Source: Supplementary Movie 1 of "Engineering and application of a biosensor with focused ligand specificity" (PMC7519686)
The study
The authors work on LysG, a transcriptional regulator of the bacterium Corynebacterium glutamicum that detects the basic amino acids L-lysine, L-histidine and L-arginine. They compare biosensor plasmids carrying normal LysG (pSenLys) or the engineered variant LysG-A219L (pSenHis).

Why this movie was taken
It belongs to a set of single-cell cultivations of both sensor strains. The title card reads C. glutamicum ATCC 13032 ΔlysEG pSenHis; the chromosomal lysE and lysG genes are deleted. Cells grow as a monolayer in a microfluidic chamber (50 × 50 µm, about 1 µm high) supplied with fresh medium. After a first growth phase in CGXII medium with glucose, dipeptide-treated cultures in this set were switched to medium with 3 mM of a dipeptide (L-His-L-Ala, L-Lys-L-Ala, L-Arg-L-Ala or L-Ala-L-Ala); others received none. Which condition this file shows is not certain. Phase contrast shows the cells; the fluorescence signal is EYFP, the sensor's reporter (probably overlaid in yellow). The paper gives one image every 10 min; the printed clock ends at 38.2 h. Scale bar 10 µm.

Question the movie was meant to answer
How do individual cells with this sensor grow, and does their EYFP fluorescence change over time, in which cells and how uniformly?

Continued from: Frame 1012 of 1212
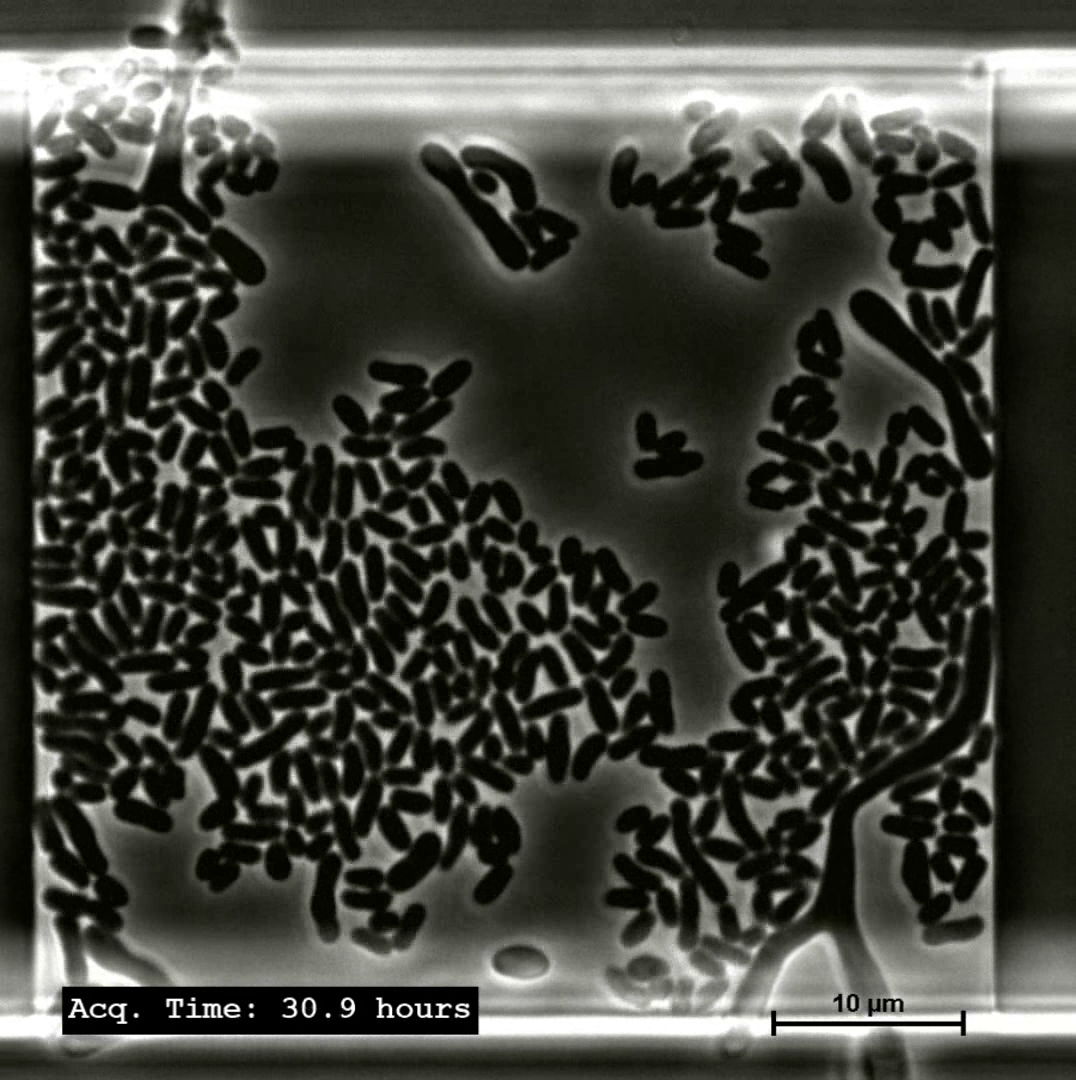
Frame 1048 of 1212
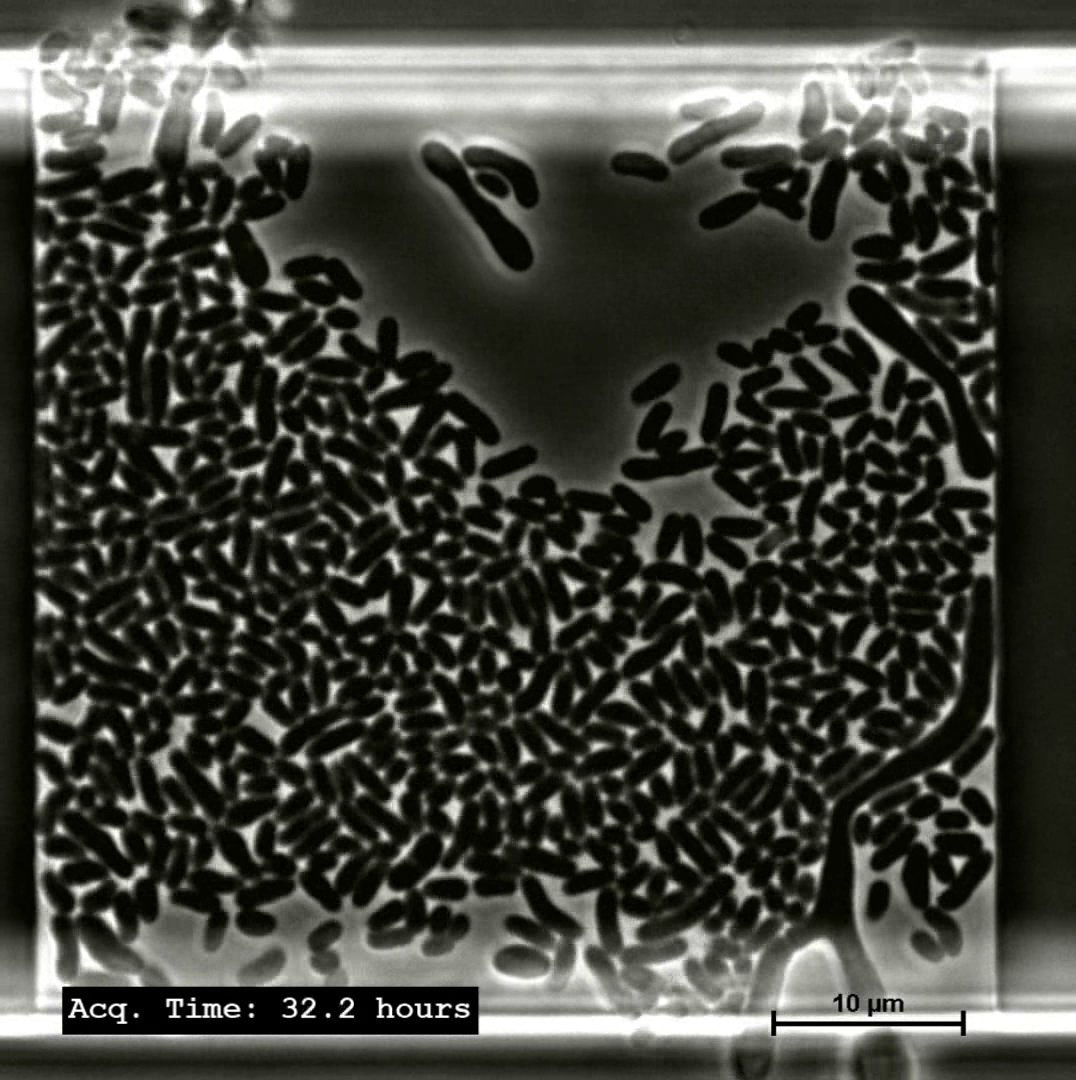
The survivors refill the chamber by growth, which supports my view that washout, not damage, emptied it. Over 1.3 h the lower gaps and the cleft between the two flanks close by about 32 h, leaving one shrinking void at the first entrance. *C. glutamicum* is non-motile, so the fronts advance because dividing cells behind them push. The occupied area rises only about 1.2-fold, much less than one early doubling time of growth would allow in full, probably because cells keep leaving at the entrances. A small V-shaped island holds its place, elongates and is overtaken by the front.

The large cells differ. The branched filament's wall-side tip gains roughly 1 µm and its legs extend outward, whereas the thick wall-side cell and the long pair barely change, suggesting arrest. The pair loses its small companions. The second forked cell comes apart at its branch point by about 31.5 h: one inner arm becomes a separate thick rod and the other is no longer joined to the stem, so late septation is the likeliest reason.

The ordinary rods show no EYFP while growing 17.5 h into Ala-Ala, so their darkness is not explained by inactivity. The thick piece cut from the second forked cell keeps its very faint signal without lengthening.

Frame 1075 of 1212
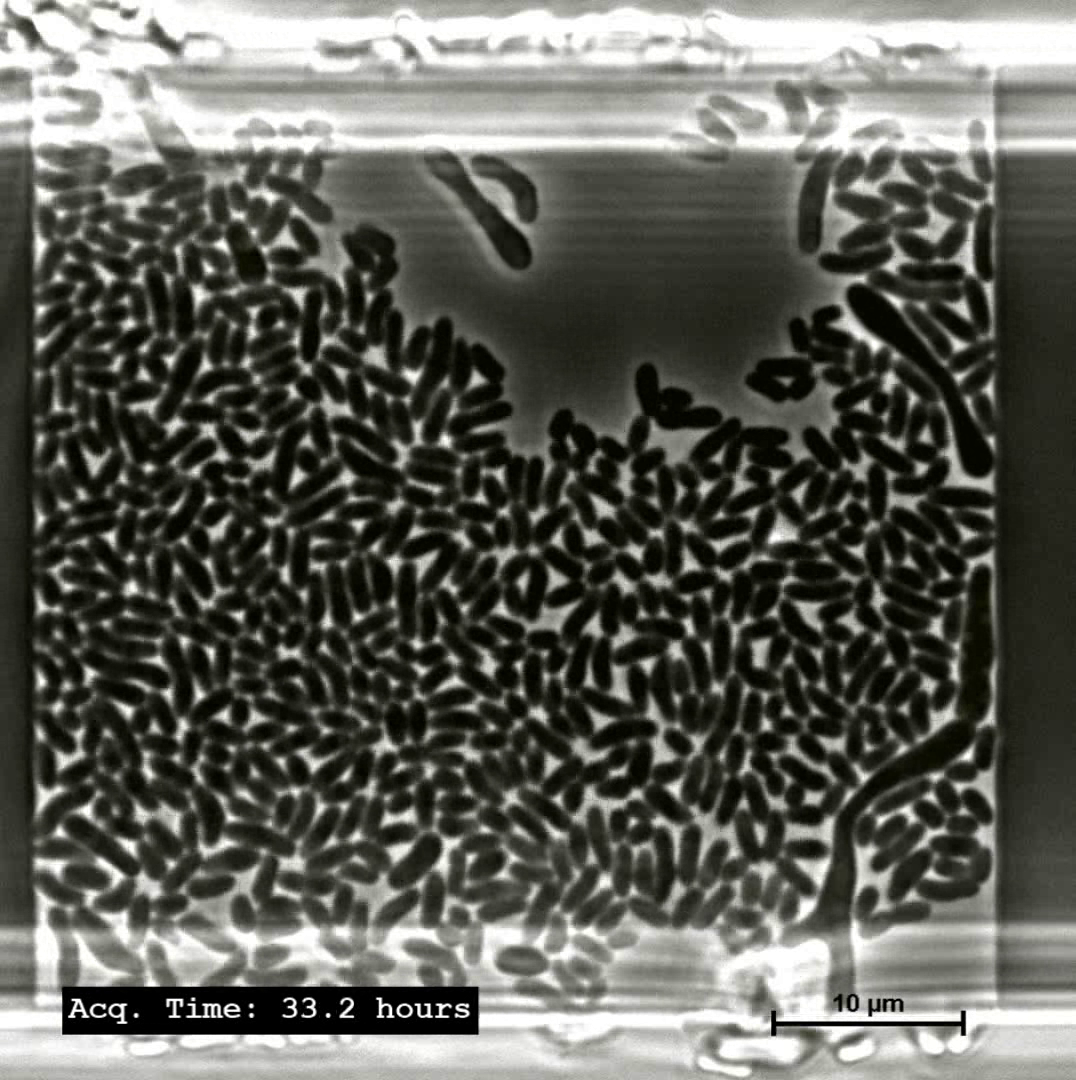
The survivors keep closing the void by growth and division until about 32.9 h, its inner front and flank advancing roughly 2-3 µm, with more rods crowding the second entrance. A small group stranded in the opening at 32.5 h stays through 32.9 h but is gone by 33.2 h, probably washed away, so refilling is growth minus continued loss.

The branched filament may at last have divided. Its smooth bend along the side wall is by 32.9 h a sharp kink with a notch, as expected if a septum formed and snapped, though a crease remains possible. The thick wall-side cell and the long pair still barely change, supporting arrest.

The segment beyond that kink now begins to show a faint EYFP-like signal, just above its neighbours at 32.9 h and clearer at 33.2 h, while the rest of the filament gains little. Reporter made at a low, leaky rate could accumulate in a compartment that has stopped diluting it, or a failing cell may autofluoresce. The ordinary rods stay dark after 18.5 h with Ala-Ala, so this is not a general response to the peptide.

Refractile material now lines both channels and obscures one filament leg. It is probably released cells or clumps, perhaps with altered flow; the overall paling is optical.

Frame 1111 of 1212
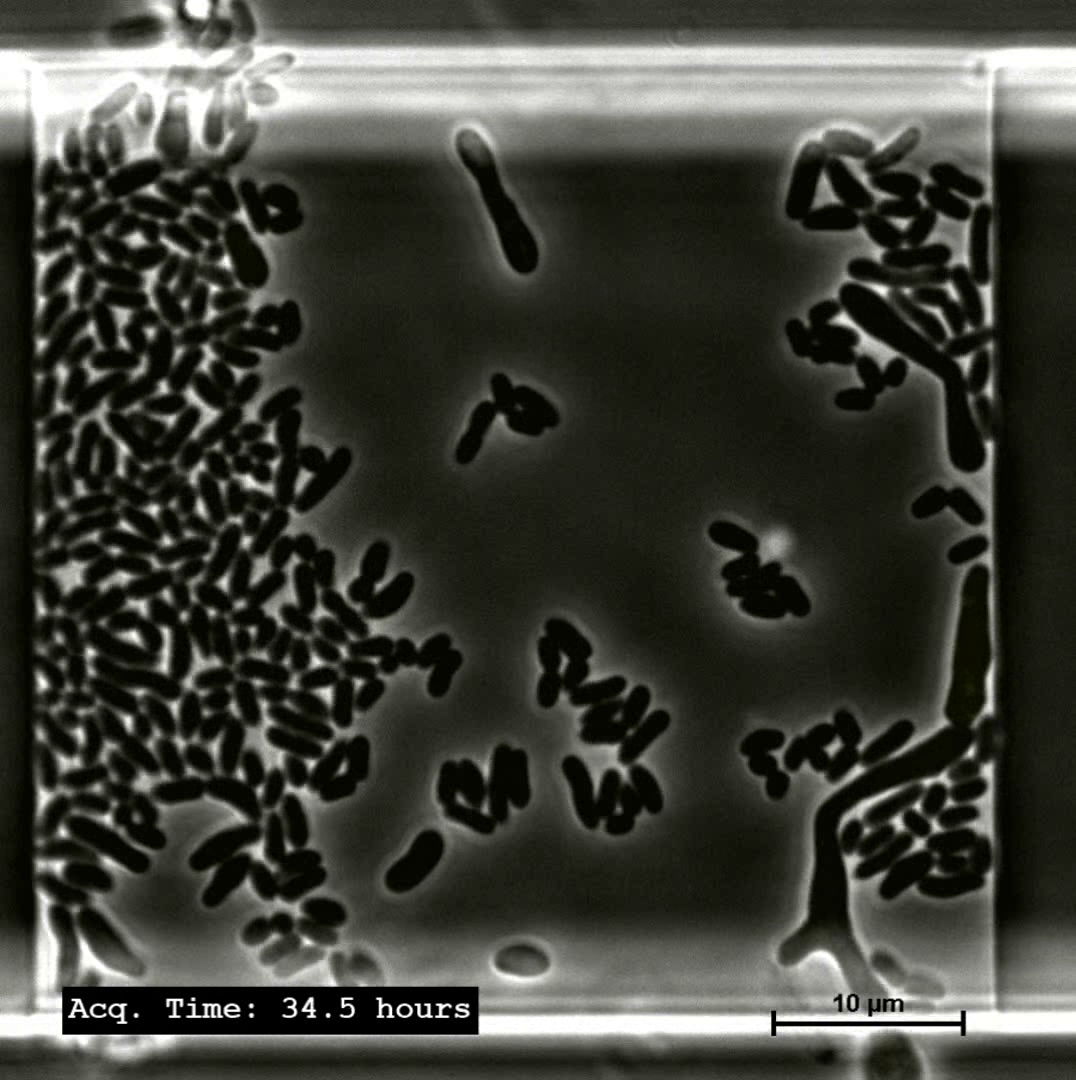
The population first stalls and then fails a second time. From 33.2 to 34.2 h, while clumped material lines both channels, nearly every rod keeps its place and size and the void stops shrinking, whereas the sheet normally rearranges completely within 20 min. Obstructed flow probably starved the cells or limited oxygen. Between 34.2 and 34.5 h about two fifths of the occupied area then empties and a corridor opens from one entrance to the other. Most of the clumped material vanishes in the same step, so a cleared clog probably sent a flow surge through the chamber.

Thick cells stay put, including isolated ones in the cleared zone, which strongly supports wedging. One partner of the long pair is lost. The branched filament holds, its fork and both legs now exposed again.

Its wall-side segment grows steadily brighter in EYFP-like signal through the stall, and the step at the kink favours a completed septum. The rest of the filament and the thick piece from the second forked cell carry only a weak excess. Non-growing compartments could accumulate leaky reporter or autofluoresce; it does not look like an Ala-Ala response, since the small rods stay dark after nearly 20 h, even though the stall removed dilution by growth for about an hour.

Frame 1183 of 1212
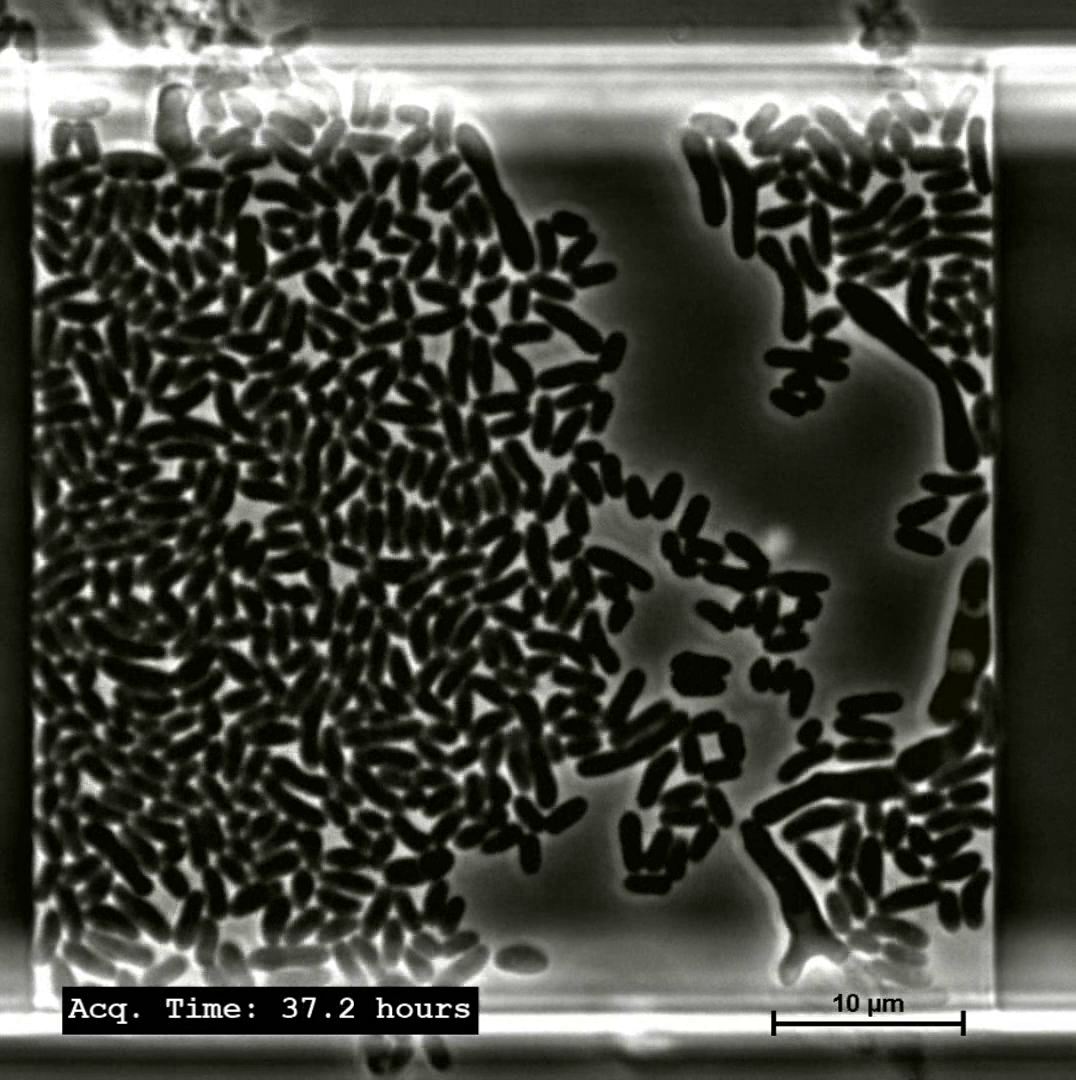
The survivors resume growth at once and rebuild the sheet: rods rearrange at the usual pace again, the front crosses the corridor, and the occupied area grows about 1.7-fold in 2.7 h. Recovery within 20 min shows that the stall was imposed from outside and did not damage most cells. The net doubling of about 3.4 h is slower than the early 1.6 h but includes losses at the entrances. A stranded cluster in the void multiplies severalfold in place, so exposed rods still divide. Most isolated thick cells keep their length as the front reaches them, which again fits arrest.

The branched filament now divides clearly. Its bend is intact at 36.5 h but by 36.9 h is a sharp V separating the arm from the forked part, and a notch marks another likely boundary nearer the wall. Septation was therefore delayed, not lost.

The faintly EYFP-like wall-side segment stops brightening after 34.5 h and does not lengthen. From about 35.5 h it looks mottled, with ring-like pale spots. Failing cytoplasm, with retained reporter or autofluorescence, is probable. The ordinary rods stay dark 22.5 h into Ala-Ala, so LysG-A219L still shows no response.

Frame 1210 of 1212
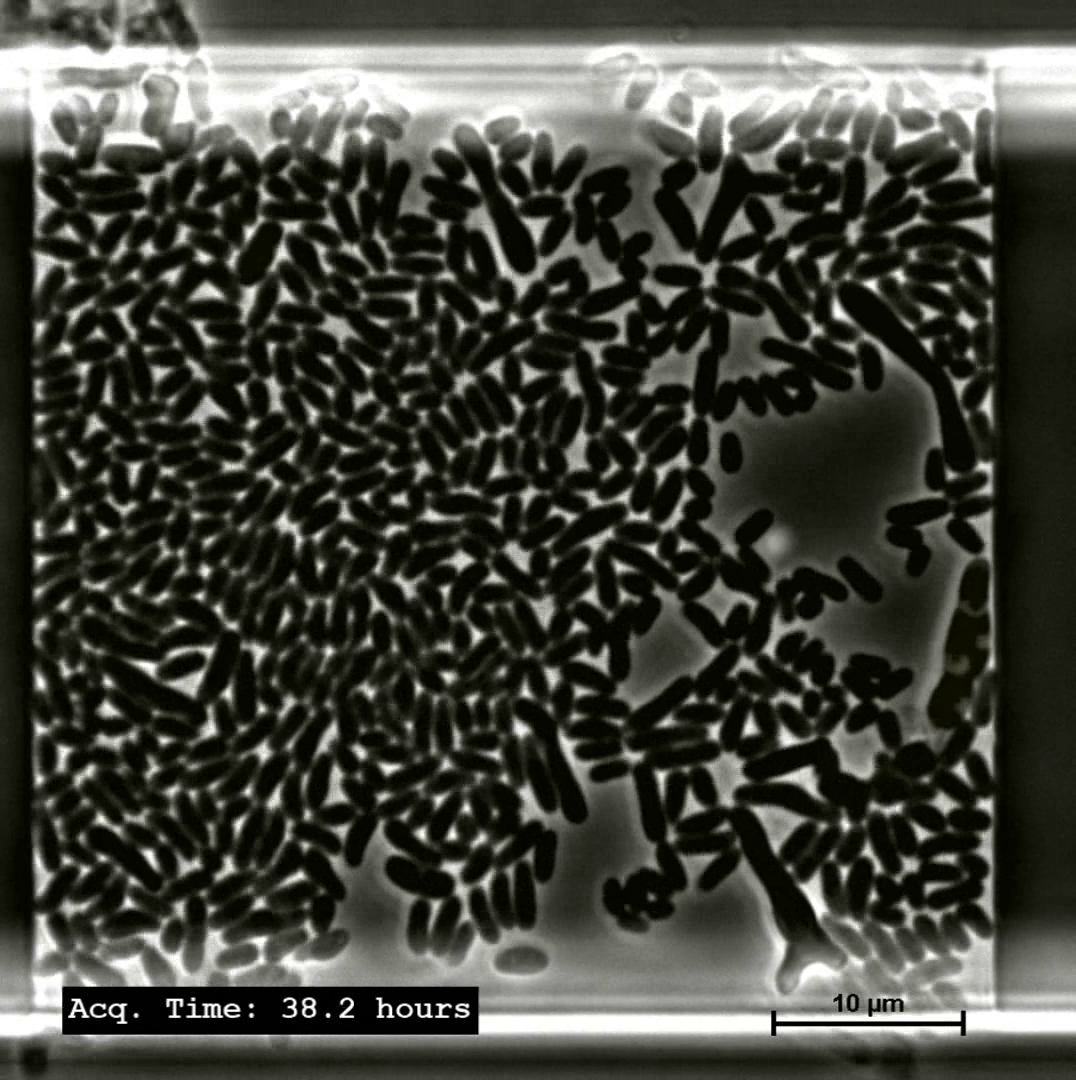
The survivors have nearly resealed the sheet. Between 37.2 and 38.2 h, growth from both flanks bridges the corridor at the first entrance and again mid-chamber, leaving one pocket and smaller gaps near the second entrance; about nine tenths of the chamber is occupied again. Single rods still come loose at the openings, so the cells' true growth exceeds this net gain.

The branched filament keeps breaking up: its arm, one piece at 37.2 h, now lies as shorter, angled cells, while the forked part holds its length. This supports delayed septation, with division catching up unevenly along the cell. The isolated thick cells remain arrested. The faintly EYFP-like wall-side segment keeps its pale patches and its brightness without lengthening, as expected if its cytoplasm is degenerating.

After 23.5 h with Ala-Ala, the ordinary rods end uniformly dark while dividing, so this peptide does not visibly activate LysG-A219L. The sensor itself is able to respond: in the companion cultures of the same strain most cells become bright within a few hours of receiving His-Ala or Arg-Ala. Plasmid loss or a weak signal in this particular chamber cannot be ruled out.

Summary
*C. glutamicum* ΔlysEG pSenHis uses LysG-A219L to link internal basic amino acids to *eyfp* transcription, and growth dilutes the EYFP it makes. About a dozen small groups grew to more than 600 dark cells by 5.7 h, doubling roughly every 1.6 h at first, and filled the chamber by 8-9 h. After that, division pushed cells out of the entrances. Inner cells became short and nearly round, probably because outer cells consumed nutrients first.

Ala-Ala, a dipeptide without a basic amino acid, was supplied from 14.7 h. Inner cells had lengthened by 18.5 h, and from about 19 h a few cells grew into long filaments, two of them branched. About a third of the occupied area was lost at 30.2-30.5 h and two fifths at 34.2-34.5 h, probably by flow surges; before the second loss the whole sheet stood still for about an hour while clumps lined the channels. Both times the survivors regrew, and they had nearly resealed the sheet by 38.2 h. The branched filaments divided late. One wall-side segment became faintly EYFP-like from about 32.9 h, rose until 34.5 h and then stayed level, and a thick piece of the second forked cell carried a weaker signal from about 30 h.

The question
The cells grow and divide vigorously except during the stall, but their EYFP shows no visible change: ordinary rods are uniformly dark before Ala-Ala (frames 124-583) and for 23.5 h with it (frames 589-1210). Sisters, inner cells, edge cells and regrowing survivors all look alike. The only exceptions are abnormal, non-elongating pieces of the branched filaments (frames 1003-1210), whose timing and isolation do not suggest a response to the peptide. The companion movies supply the positive control: the same strain becomes bright with His-Ala and Arg-Ala, within a few hours, and only weakly so with Lys-Ala. The same peptide given to cells with normal LysG (pSenLys) is accompanied by a small rise, which this strain does not show. The movie therefore answers clearly for growth and for the absence of a strong response to Ala-Ala; a signal below the display threshold, or plasmid loss in this chamber, remains possible.

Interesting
1. Inner cells shorten as the sheet closes (frame 430, median about 1.5 µm against 1.75 µm near the entrances) and this difference is gone within hours of the switch (frame 679). Nutrient limitation, partly relieved by alanine, could explain this. The size change is clear, the cause uncertain. Test: vary glucose and flow, and compare a mock medium switch with alanine or Ala-Ala.

2. Branched filaments keep extending their tips, then divide late and unevenly (frames 688-1210). Septation may be blocked for a time while polar growth continues, perhaps by an SOS response or prophage induction. The delay is fairly certain, the trigger a guess. Test: image FtsZ, DivIVA and an SOS reporter, and repeat in a prophage-free strain.

3. The wall-side segment brightens around and during the growth stall, then stays level and becomes mottled with pale patches (frames 1066-1210). Non-growing cytoplasm may retain leaky EYFP, or a dying cell may autofluoresce; degeneration is likely, the signal's identity unknown. Test: measure raw fluorescence against a strain without *eyfp*, with a membrane-integrity dye, during an imposed flow stop.

